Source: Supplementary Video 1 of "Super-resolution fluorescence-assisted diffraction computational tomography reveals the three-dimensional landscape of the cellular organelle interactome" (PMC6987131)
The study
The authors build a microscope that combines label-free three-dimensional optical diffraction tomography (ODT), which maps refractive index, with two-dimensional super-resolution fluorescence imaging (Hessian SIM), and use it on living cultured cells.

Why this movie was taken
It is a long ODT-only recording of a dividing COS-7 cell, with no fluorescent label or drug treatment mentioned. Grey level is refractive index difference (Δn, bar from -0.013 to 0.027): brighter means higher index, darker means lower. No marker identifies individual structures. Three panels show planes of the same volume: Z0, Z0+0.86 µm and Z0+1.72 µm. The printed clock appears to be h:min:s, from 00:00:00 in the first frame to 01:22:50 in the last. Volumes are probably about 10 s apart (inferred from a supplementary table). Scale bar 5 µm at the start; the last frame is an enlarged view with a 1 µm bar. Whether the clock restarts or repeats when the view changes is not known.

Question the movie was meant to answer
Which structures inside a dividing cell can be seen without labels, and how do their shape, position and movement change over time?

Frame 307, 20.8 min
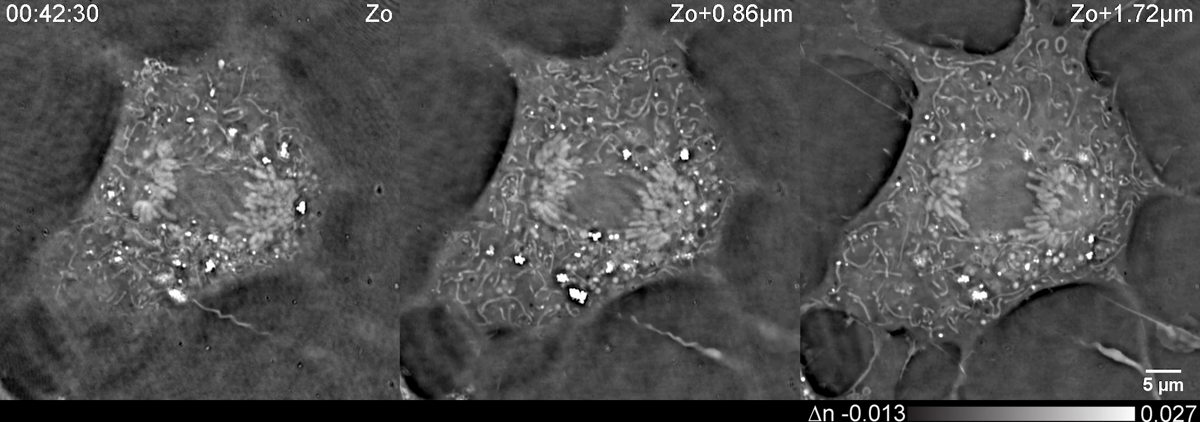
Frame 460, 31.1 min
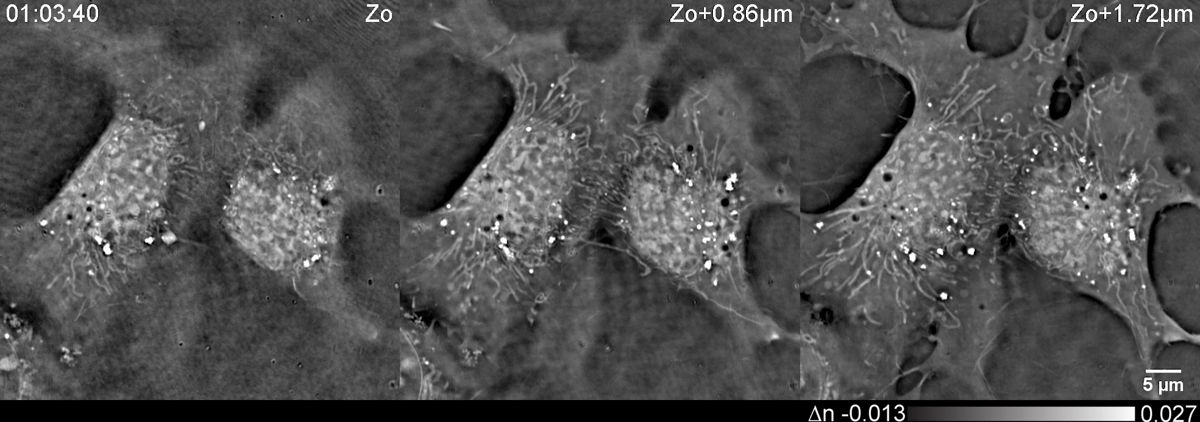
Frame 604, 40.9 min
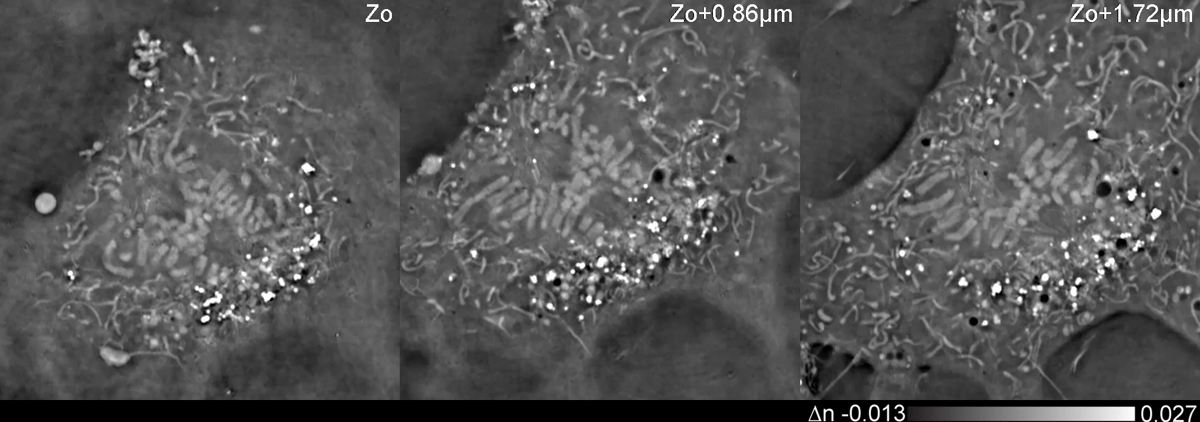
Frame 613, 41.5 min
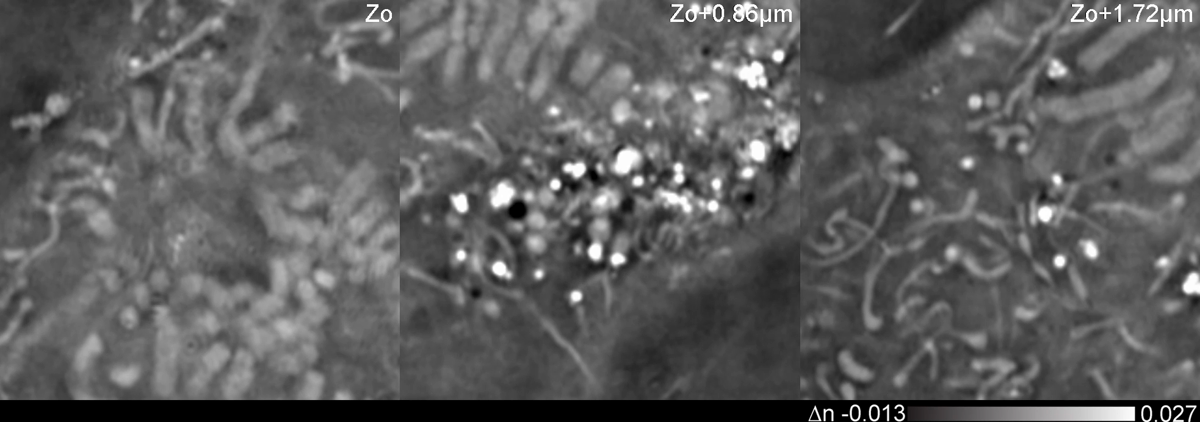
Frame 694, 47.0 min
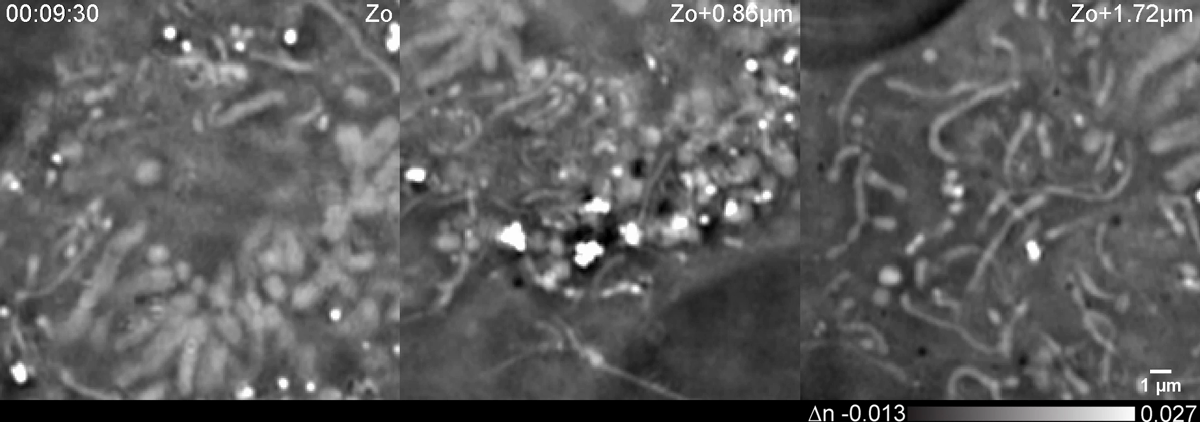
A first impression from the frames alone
A comb of short parallel threads fills the former interzone just before the daughters part. Seen: many short, roughly parallel, fairly evenly spaced threads stand side by side between the nuclei. They are oriented across the division plane and meet the edge of one nucleus almost at right angles. This same zone was nearly free of threads in anaphase (about 42:30). By 01:07:50 a gap has opened here and the comb is mostly lost from the far side, while a few aligned threads remain beside the other daughter at 01:12:30. The notes mention mitochondria entering the interzone, but not this ordered palisade. Inference: mitochondria may be drawn in along leftover midzone microtubules, which would make them a label-free readout of midzone polarity and a way of dividing mitochondria between daughters at the last moment. Some threads could instead be thick microtubule bundles or membrane folds stretched across the closing furrow.

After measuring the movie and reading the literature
Mitochondria line up between newly forming daughter cells
In one unlabelled dividing cell, short threads that look like mitochondria fill the space between the two new nuclei and lean loosely in one direction for several minutes, but threads elsewhere in the cell are about as well aligned at that time, which fits known mitochondrial behaviour late in division.

The claim that these threads form a special comb does not survive its control. In the same frames, 36 of 100 boxes elsewhere were as well ordered as the zone between the nuclei. What remains, in 1 of 1 cell with visible cytokinesis, is that short threads fill this zone and lean loosely one way. No label, second dividing cell or single-thread track was available to test identity, repeat or fate.

The threads are real. They are visible between the new nuclei at clock 01:02:50-01:03:40, and ridge density rises from 0.073 in early anaphase to 0.135. Order pooled over 13 frames is 0.356, above the 95th percentile (0.264) of 200 earlier boxes, and stays above it in 24 of 25 shifted boxes. Yet only 5 of 13 single frames pass the single-frame threshold, and the third plane is weak (0.195). The method passes synthetic lines and finds nothing in empty medium. The pattern rearranges while the fixed background persists, so it is not a fringe.

Several details were overstated. The spacing is uneven and the pieces are short. The axis is about 19° off the line between nuclei. Sparse ridges in early anaphase already lie at the same angle, and are more ordered, on few pixels. The array therefore fills in rather than suddenly aligning. The daughters do not part: a hole opens beside a persisting bridge.

Most threads are probably mitochondria: width and contrast resemble threads elsewhere in this cell and MitoTracker-positive ones in Video 4, and some form rings. This is inferred, since widths approach the resolution limit.

The cause is untested. Lawrence and Mandato showed mitochondria reaching the division site by microtubules, with exclusion from the bundled midzone; later work points to astral microtubules. Leftover midzone microtubules remain possible but unsupported here, passive crowding is not excluded, and nothing shows last-moment sharing between daughters.

The source paper already reports tubules aligning during cytokinesis, in text and Fig. 2e-f, for the peripheral fan. Fig. S11 shows only an arrested cell. Parallel late mitochondria pointing away from the division plane are published too.

Verdict: a real but modest, single-cell, label-free view of known late-division behaviour. A MitoTracker and tubulin recording of dividing cells would decide the mechanism.

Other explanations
1. General telophase alignment with nothing special about the interzone: about 65%, compatible with the mitochondrial identity. For: 36 of 100 same-frame boxes are as ordered; source Fig. 2f shows the peripheral fan. Against: those boxes may include aligned cell edges.
2. Passive alignment or crowding between two nuclei as the main cause: about 20%. For: zone narrows as density rises. Against: narrowing along the division axis should turn rods across it (inference). Not tested.
3. Microtubule bundles seen directly: about 6%. For: sparse anaphase texture at the same angle, R 0.42. Against: short pieces, bends and rings, mitochondria-like width and contrast.
4. ER, membrane folds or retraction fibres: about 5%. For: a real thin fibre runs along the hole. Against: threads lie within cytoplasm in three planes; ER in Video 3 looks fainter and net-like by eye.
5. Fringe or fixed pattern: under 1%.
6. Chance placement of a hand-drawn box: reduced, since 24 of 25 shifted boxes stay above the 95th percentile of earlier cytoplasm, but it is one cell.

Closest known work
Nearest: PMC3749163 (Lawrence and Mandato 2013; opened, passages). Same: mitochondria gather at the division site after anaphase onset, microtubule-dependent, several mammalian lines; late dip from exclusion by bundled midzone. Differs: fluorescence intensity, no thread orientation in passages read.
PMC4812650 (2016; opened, passages): mitochondria associated with equatorial and polar astral microtubules, Miro-1/KIF5B. Same: likely mechanism. Differs: labelled HeLa.
PMC4538849 (Cenp-F/Miro 2015; opened, passages): mitochondria parallel in late cytokinesis, extending away from the division plane. Same: parallel arrays at this stage. Differs: polar side.
PMC8595210 (review; opened, passages) summarises this.
PMC6922317 (label-free index maps including division; seen in search only, a check, not opened).
Left as new: only a label-free view, in one COS-7 cell, of the orientation of threads between the nuclei.

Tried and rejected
Specially ordered interzone: tested, rejected (36 of 100 same-frame boxes as ordered). Even spacing: rejected. Sudden onset of alignment with the comb: rejected (same angle and higher sparse order in anaphase). Fixed-pattern artefact: rejected. Automatic zone from tracked nuclei: box fell partly on the left nucleus and gave negative order, unvalidated library angles; discarded. A rerun stopped on a version error, rewritten and validated. Single-thread fate across the opening: not attempted, since patterns correlate only 0.10-0.25 after 12-18 frames.

